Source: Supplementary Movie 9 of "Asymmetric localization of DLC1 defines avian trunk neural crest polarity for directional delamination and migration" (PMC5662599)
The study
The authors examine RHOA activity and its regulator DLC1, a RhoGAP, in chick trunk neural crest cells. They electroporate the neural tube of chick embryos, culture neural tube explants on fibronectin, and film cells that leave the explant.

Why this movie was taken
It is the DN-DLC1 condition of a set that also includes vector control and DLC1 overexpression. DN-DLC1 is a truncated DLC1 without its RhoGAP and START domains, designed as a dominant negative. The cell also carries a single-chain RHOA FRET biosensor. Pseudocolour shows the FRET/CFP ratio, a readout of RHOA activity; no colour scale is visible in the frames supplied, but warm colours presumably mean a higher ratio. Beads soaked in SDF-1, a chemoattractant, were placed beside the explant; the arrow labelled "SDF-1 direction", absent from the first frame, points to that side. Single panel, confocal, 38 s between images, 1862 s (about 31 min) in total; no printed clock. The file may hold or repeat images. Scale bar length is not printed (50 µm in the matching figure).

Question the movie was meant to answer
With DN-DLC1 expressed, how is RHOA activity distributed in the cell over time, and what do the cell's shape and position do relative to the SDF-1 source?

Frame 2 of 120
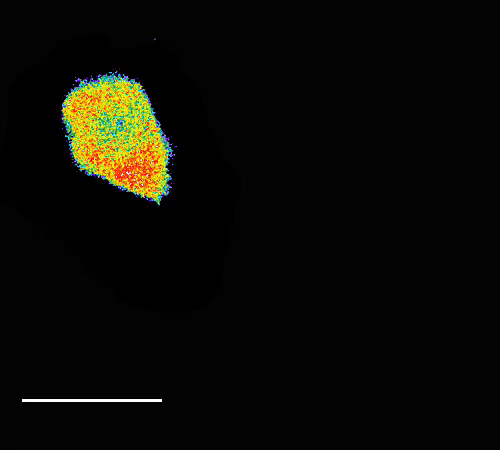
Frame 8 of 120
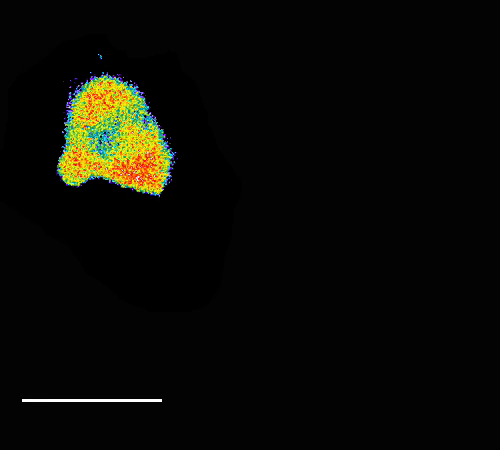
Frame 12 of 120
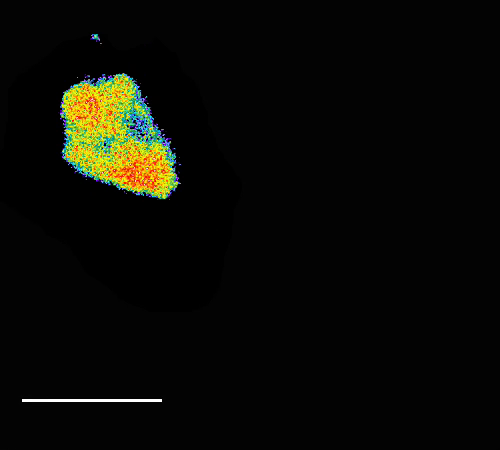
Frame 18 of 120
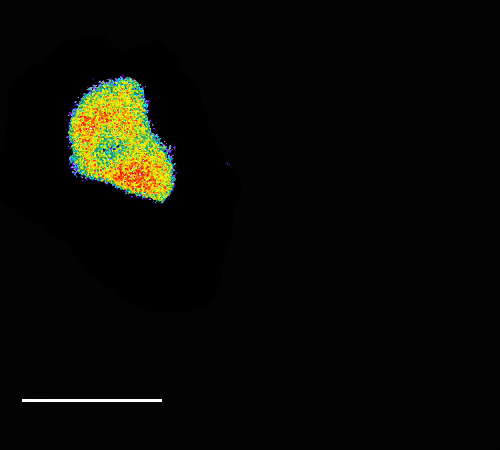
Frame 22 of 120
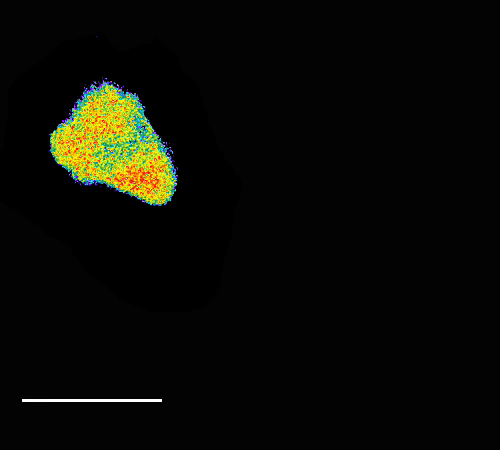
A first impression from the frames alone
The RHOA peak changes ends, mainly because the SDF-1-facing end loses activity, and most of the drift toward SDF-1 falls in the same period. Seen: the tapered end holds the strongest ratio until about frame 36. The two zones are nearly equal by frame 40, and from about frames 44-45 the strongest zone lies in the blunt half. My notes put the facing-end peak at about 6.0 falling to 4.9, against 5.2 rising to 5.4 in the far half. About two thirds of the roughly 10 µm drift toward SDF-1 falls in the last 9 min. Known: RHOA-ROCK signalling is often higher at the rear of polarised migrating cells. Inference: despite DN-DLC1, the cell may slowly lower RHOA at its facing end, through residual DLC1 or another GAP. A weak, late polarisation would qualify the label 'unpolarised'. Bleaching lowers the ratio overall but would not by itself reverse the ends; local thickness or focus changes could mimic part of it. This is one cell.

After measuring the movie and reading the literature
RHOA hot spot leaves one cell's bead-facing tip
In one neural crest cell (1 of 1 filmed) with the RHOA regulator DLC1 blocked, the spot of highest RHOA sensor signal fades from the tip facing the attractant bead and, after about 23-27 minutes, a weaker spot in the other half becomes the strongest, but the cause is untested.

This rests on one cell, and the tests that would assign a cause (more DN-DLC1 cells, bead-free controls, a non-responsive sensor, a volume marker, a fixed landmark) are not in the files.

A neural crest cell that expresses dominant-negative DLC1 starts with its highest RHOA sensor ratio in the tapered tip facing the SDF-1 beads. Over half an hour that hot spot fades. Decoded with the movie's own colour bar, the peak in the facing half falls from 6.1 to 5.1, while the far peak stays near 5.4 and ends at 5.6. The far peak first wins at frame 38 and holds from frame 43. About two thirds of the 9.7 um drift along the arrow falls in the last 9 minutes. The reader's observation is there.

Its size is modest. The far/facing ratio of half means goes from 0.90 to 1.01, or 0.92 to 1.04 without the dark zones, and the outermost facing quarter is still marginally higher at the end, 4.57 against 4.49. The control cell stays at 1.23-1.26. The cell loses one asymmetry more than it gains the opposite one. The left/right ratio rises about as much, the polarity vector shrinks and turns leftwards, and the link to velocity is weak after detrending. Nothing ties the change specifically to SDF-1.

Bleaching cannot swap the ends. The tip falls at every depth and does not narrow, which argues against simple thinning. But the ratio drops near every edge, a low central zone first occupies the place where the late hot spot appears, and the peak index also climbs in the control as that cell changes shape. Thickness, organelle movement and stage drift remain partly open.

On half means, 1 of 4 other measured cells shows a comparable slow shift: Movie 3, which the paper describes as a front-to-back switch in untreated cells. Fig. 4h prints this same DN-DLC1 cell, with the loss of the hot tip visible but unremarked, and Fig. 4i shows the DN-DLC1 population (n=88) near 1 with no rise. A reviewer had pointed to DN-DLC1 cells that localised RHOA, some temporarily; that panel was removed. Stationary HeLa cells are known to lack a consistent RHOA polarity.

My reading: a weak, slow redistribution in one cell, consistent with fluctuation around a ratio of one. Late, SDF-1-guided polarisation through another GAP or residual DLC1 is possible but untested.

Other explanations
1) Residual front-lowering of RHOA under SDF-1 despite DN-DLC1 (the reader's reading): about 12%. For: the direction, the late rear retraction, and the precedent in untreated cells (Movie 3, Fig. 1l-n). Against: all the points listed against SDF-1 steering; n=1.
2) Thickness, focus, rounding or organelle movement as the main cause: about 23%. For: the ratio falls steeply toward the edge in every period (2.7 at 1-3 px to about 5.0 inside); a low central zone (possibly the nucleus) at frame 2 lies where the late hot spot appears, and that fixed place rises 4.10 to 5.26; the peak index also climbs in control Movie 7 as its shape changes. Against: the tip falls at all depths without narrowing. My pixel-noise proxy was flat but did not separate rim from interior well, so it decides nothing.
3) Bleaching or per-frame scaling as sole cause: about 5%. A common factor cannot change the order of the ends; it may explain part of the 6% global fall.
4) Stage drift for the translation: not excluded; the visible outline is a static mask.

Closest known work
Nearest, opened: PMC5662599 (source), Fig. 1l-n: RHOA redistributes before a front-to-back switch under SDF-1. Same: sign and slow time course. Differs: untreated cell, ends strongly polarised, 62 min. Left as new: one example of a weak shift in a DN-DLC1 cell, within the published population range near 1.
PMC2603592 (opened in passages): HeLa with EGF; migratory cells keep RHOA at the rear while front and sides fall; stationary cells show no consistent polarity. Differs: cell, stimulus, no DLC1 change.
PMC7380942 (opened in passages): RHOA waves from leading edge to rear; movement cycle about 45 min. Differs: mechanism, no DLC1 change.
Not opened, abstracts only: PMC8595366 (weakly polarised neutrophil-like cells can be reoriented), PMC4510974 (TNS3-DLC1 switch controls RHOA in directed migration).

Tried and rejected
Second half of the file as new data: same images. Dark zone or rim as the cause of the peak swap: it persists with them left out and at three erosions. Bleaching alone: the order of ends changes. Tight link of ratio and velocity: not supported after detrending. Pixel noise as thickness proxy: not usable. GFP bleed-through: less likely, since DLC1 and DN-DLC1 were also cloned in IFP2.0 for co-electroporation, but pCIG-nlsEGFP versions exist too and the vector in this cell is not shown. Folder 'other2' was listed but could not be viewed.

